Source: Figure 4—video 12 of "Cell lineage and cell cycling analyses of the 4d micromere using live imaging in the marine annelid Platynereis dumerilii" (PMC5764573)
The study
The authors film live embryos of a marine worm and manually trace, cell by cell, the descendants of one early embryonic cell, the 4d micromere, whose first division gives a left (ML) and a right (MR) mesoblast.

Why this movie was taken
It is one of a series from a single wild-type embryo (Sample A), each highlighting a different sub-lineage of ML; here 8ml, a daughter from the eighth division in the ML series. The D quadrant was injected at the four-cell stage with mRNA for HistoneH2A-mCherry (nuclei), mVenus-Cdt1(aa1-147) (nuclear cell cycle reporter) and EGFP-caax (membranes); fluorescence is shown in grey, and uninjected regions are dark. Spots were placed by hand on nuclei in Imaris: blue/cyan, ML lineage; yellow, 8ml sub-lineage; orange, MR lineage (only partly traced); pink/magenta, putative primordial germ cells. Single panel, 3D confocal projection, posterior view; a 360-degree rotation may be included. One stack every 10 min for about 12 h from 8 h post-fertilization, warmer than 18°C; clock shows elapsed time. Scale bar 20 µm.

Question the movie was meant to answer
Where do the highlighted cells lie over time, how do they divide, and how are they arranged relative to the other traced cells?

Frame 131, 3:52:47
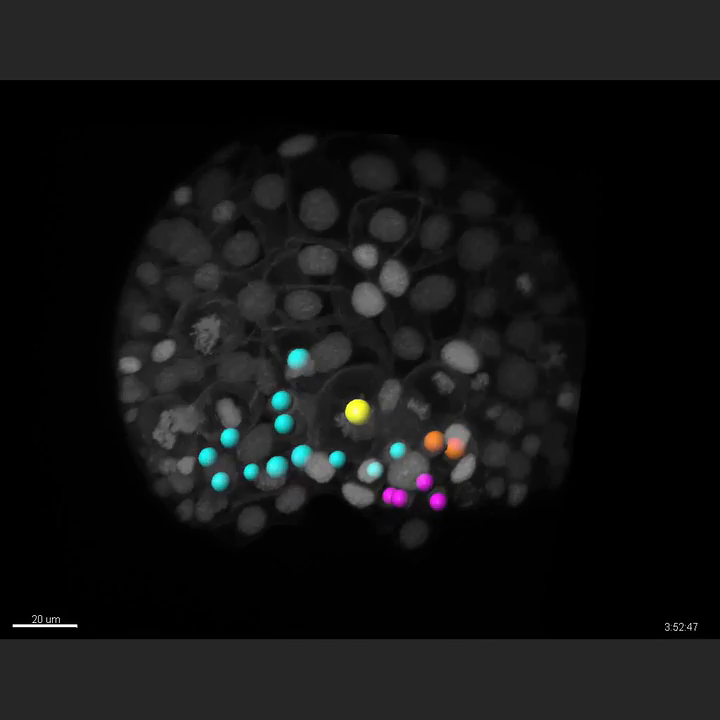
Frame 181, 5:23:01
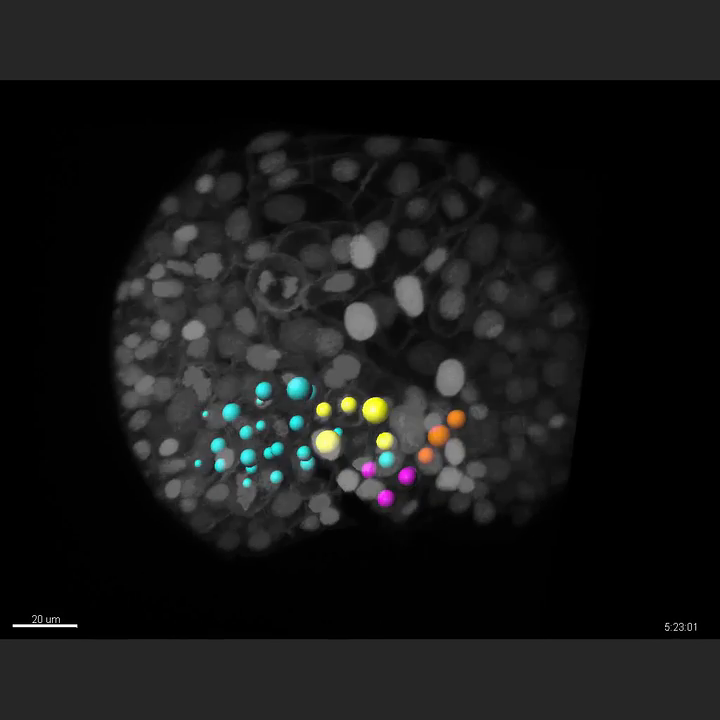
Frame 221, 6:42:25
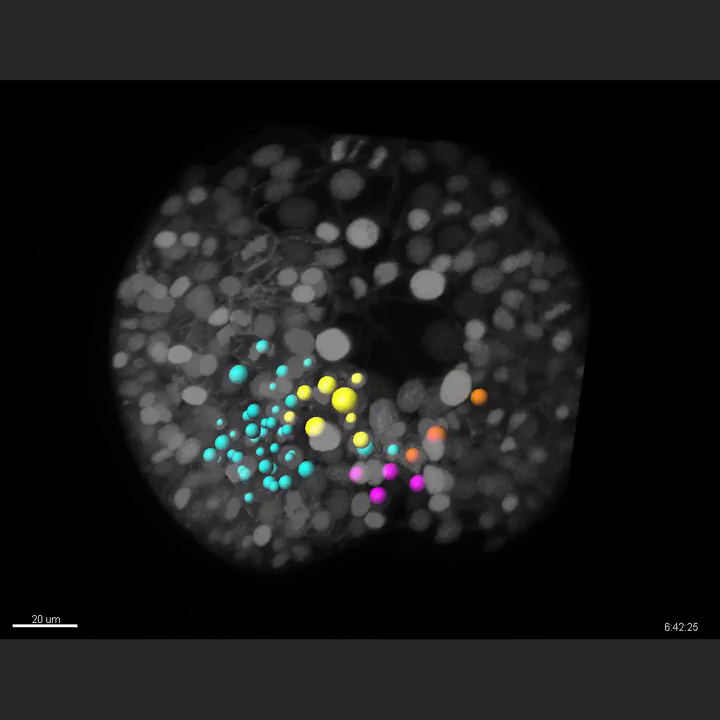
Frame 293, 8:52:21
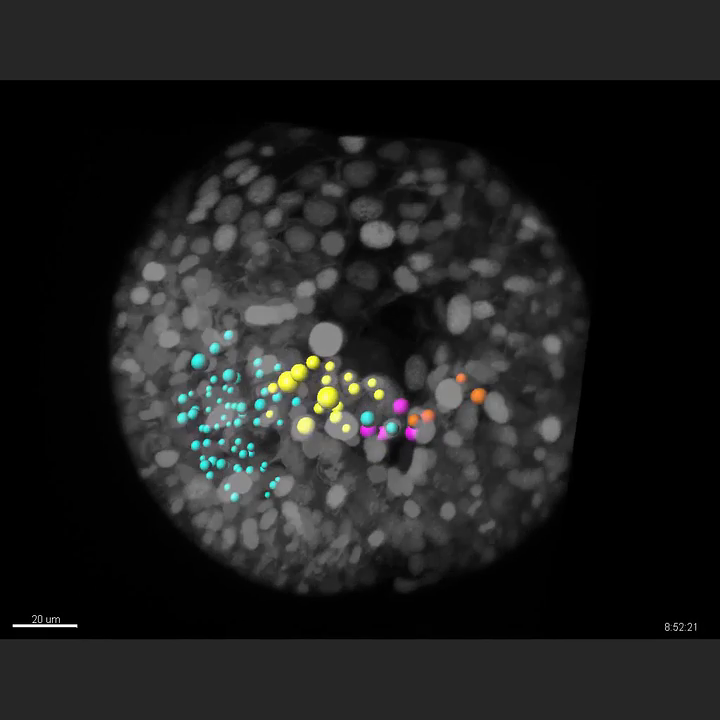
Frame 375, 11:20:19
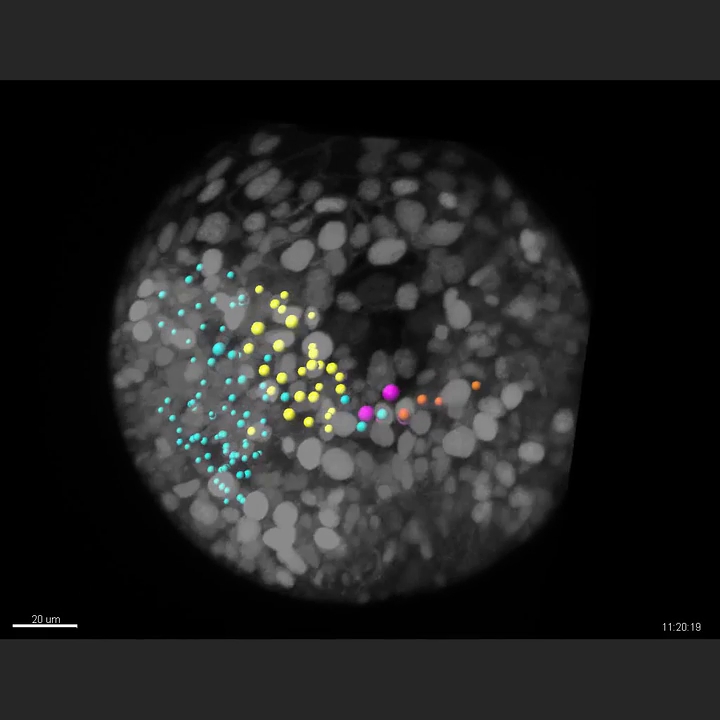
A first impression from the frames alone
ML's split at 3:13 gives a large, fast cell (8ml) and a small, slow cell (8ML). Seen: 8ml keeps the large nucleus in ML's former place, is in mitosis about 40 min later and ends with about 29 marked nuclei. 8ML is small, stays single until 6:42 and ends with five. Inference: the division may separate a segment-building teloblast-like cell from a slow-cycling reserve, with the reserve going to the small product. That reverses the size order of the first small buds. A growth-zone fate for 8ML is plausible but is not shown here.

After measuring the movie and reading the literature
Worm mesoderm stem cell's last reversed unequal split
In this worm embryo the left mesoderm stem cell splits into a large, fast-dividing cell that builds the third body segment and a small, slow-dividing cell beside the future germ cells; the source paper already describes this, including the reversed size order and the likely growth-zone fate.

What could not be tested comes first. Cell volumes need raw stacks. My automatic measurement of the 8ml nucleus failed, and taken literally it gave a smaller value than for 8ML, because it locked onto the overlaid spot. In the movies of embryos B and C I could not find the cells. What I saw myself is therefore one division in one embryo.

In Platynereis, each mesoderm stem cell (ML on the left) buds off a series of founders. The first reader noticed that its split at 3:13 gives a large, fast cell (8ml) and a small, slow one (8ML).

The timing holds. ML is in mitosis at frame 103 and has split at frame 109. 8ml is in mitosis again at frame 133 and has two marked nuclei at frame 137, a cycle of about 50 minutes. 8ML stays single through 6:42 and is two at about 6:53, a cycle of about 3 h 40 min. 8ML ends with five descendants, 8ml with about thirty. The 8ML nucleus is about 8 um across and 8ml's, by eye only, about 12 um. The remark that 8ml sits in ML's former place is weak: both spots lie about equally far from the mother's.

The paper supplies the missing checks. Figure 6S-U outlines the two cells by their membranes and 8ml is far larger, though this is the left side of one embryo. Trees of 8ML and 8MR show the same long first cycle on 6 of 6 sides in three embryos; 5 of 6 end with five cells, and Sample B's 8ML with four, although the text says five on each side. Cell-cycle traces from the three embryos agree.

The explanation is the authors' own. The text says the size difference 'was inverted' and calls it surprising. Figure 7D and its supplement show the slow cycling of 8ML with a long G2. The authors suggest that 8ML and 8MR found the mesodermal posterior growth zone and compare their slow cycling to stem cells. The first reader's reserve in the small product is the published conclusion.

Seen: unequal progeny and cycle length. Shown by the paper: unequal size. Inferred from position: growth-zone fate. Untested: whether small size causes slow cycling. The nearest paper is the source itself; Rebscher 2012 separates germ cells from growth-zone cells but, in what I read, does not trace 8ML.

Verdict: real, correctly read in the main, and already in the source paper.

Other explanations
1. Spot-size or projection artefact with equal sisters. For: spots are hand-sized and my edge measurement failed for 8ml, literally giving a smaller value. Against: single-plane membrane outlines show a large gap. About 5%.
2. Incomplete tracing of 8ML. For: manual tracing, crowded late tissue; Sample B 8ML has four ends rather than five. Against: the single-cell phase is clear until frame 221, the Cdt1 trace has one long cycle to time point 40, and 6 of 6 trees show the same long first cycle. About 3%.
3. Real difference but 8ML is not a lasting reserve (another posterior or pygidial fate). For: no tracing beyond the larva. Against: position around the germ cells in the described growth-zone region; growth-zone cells are described as incorporating EdU from about 14 hpf. About 20%.

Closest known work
PMC5764573 (the source, opened) is the nearest: same division, same embryo, same claim, with the reversal, the cycle difference, the right side and two more embryos. Nothing is left as new.
PMC3348064 (Rebscher 2012, passages read): germ cells and growth-zone cells are distinct, growth-zone cells incorporate EdU only from about 14 hpf; the passages read do not identify 8ML.
PMC3724503 (Crepidula 4d, passages read): teloblasts bud daughters of varying size; the passages read describe no reversed last division giving a growth-zone founder.
Fischer and Arendt 2013: known only through the source (size order to the seventh division); not found, not opened.

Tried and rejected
Edge measurement of the 8ml nucleus: came out at 6.4-6.9 um, against the reading, and rejected because it locks onto the spot. Spot diameter as size: hand-set. Automated early spot counts: noisy from highlights, so read from images. Finding 8ML/8ml by eye in Samples B and C: failed. 'ML's former place': not supported by spot distances. Searches for an independent earlier report found none.

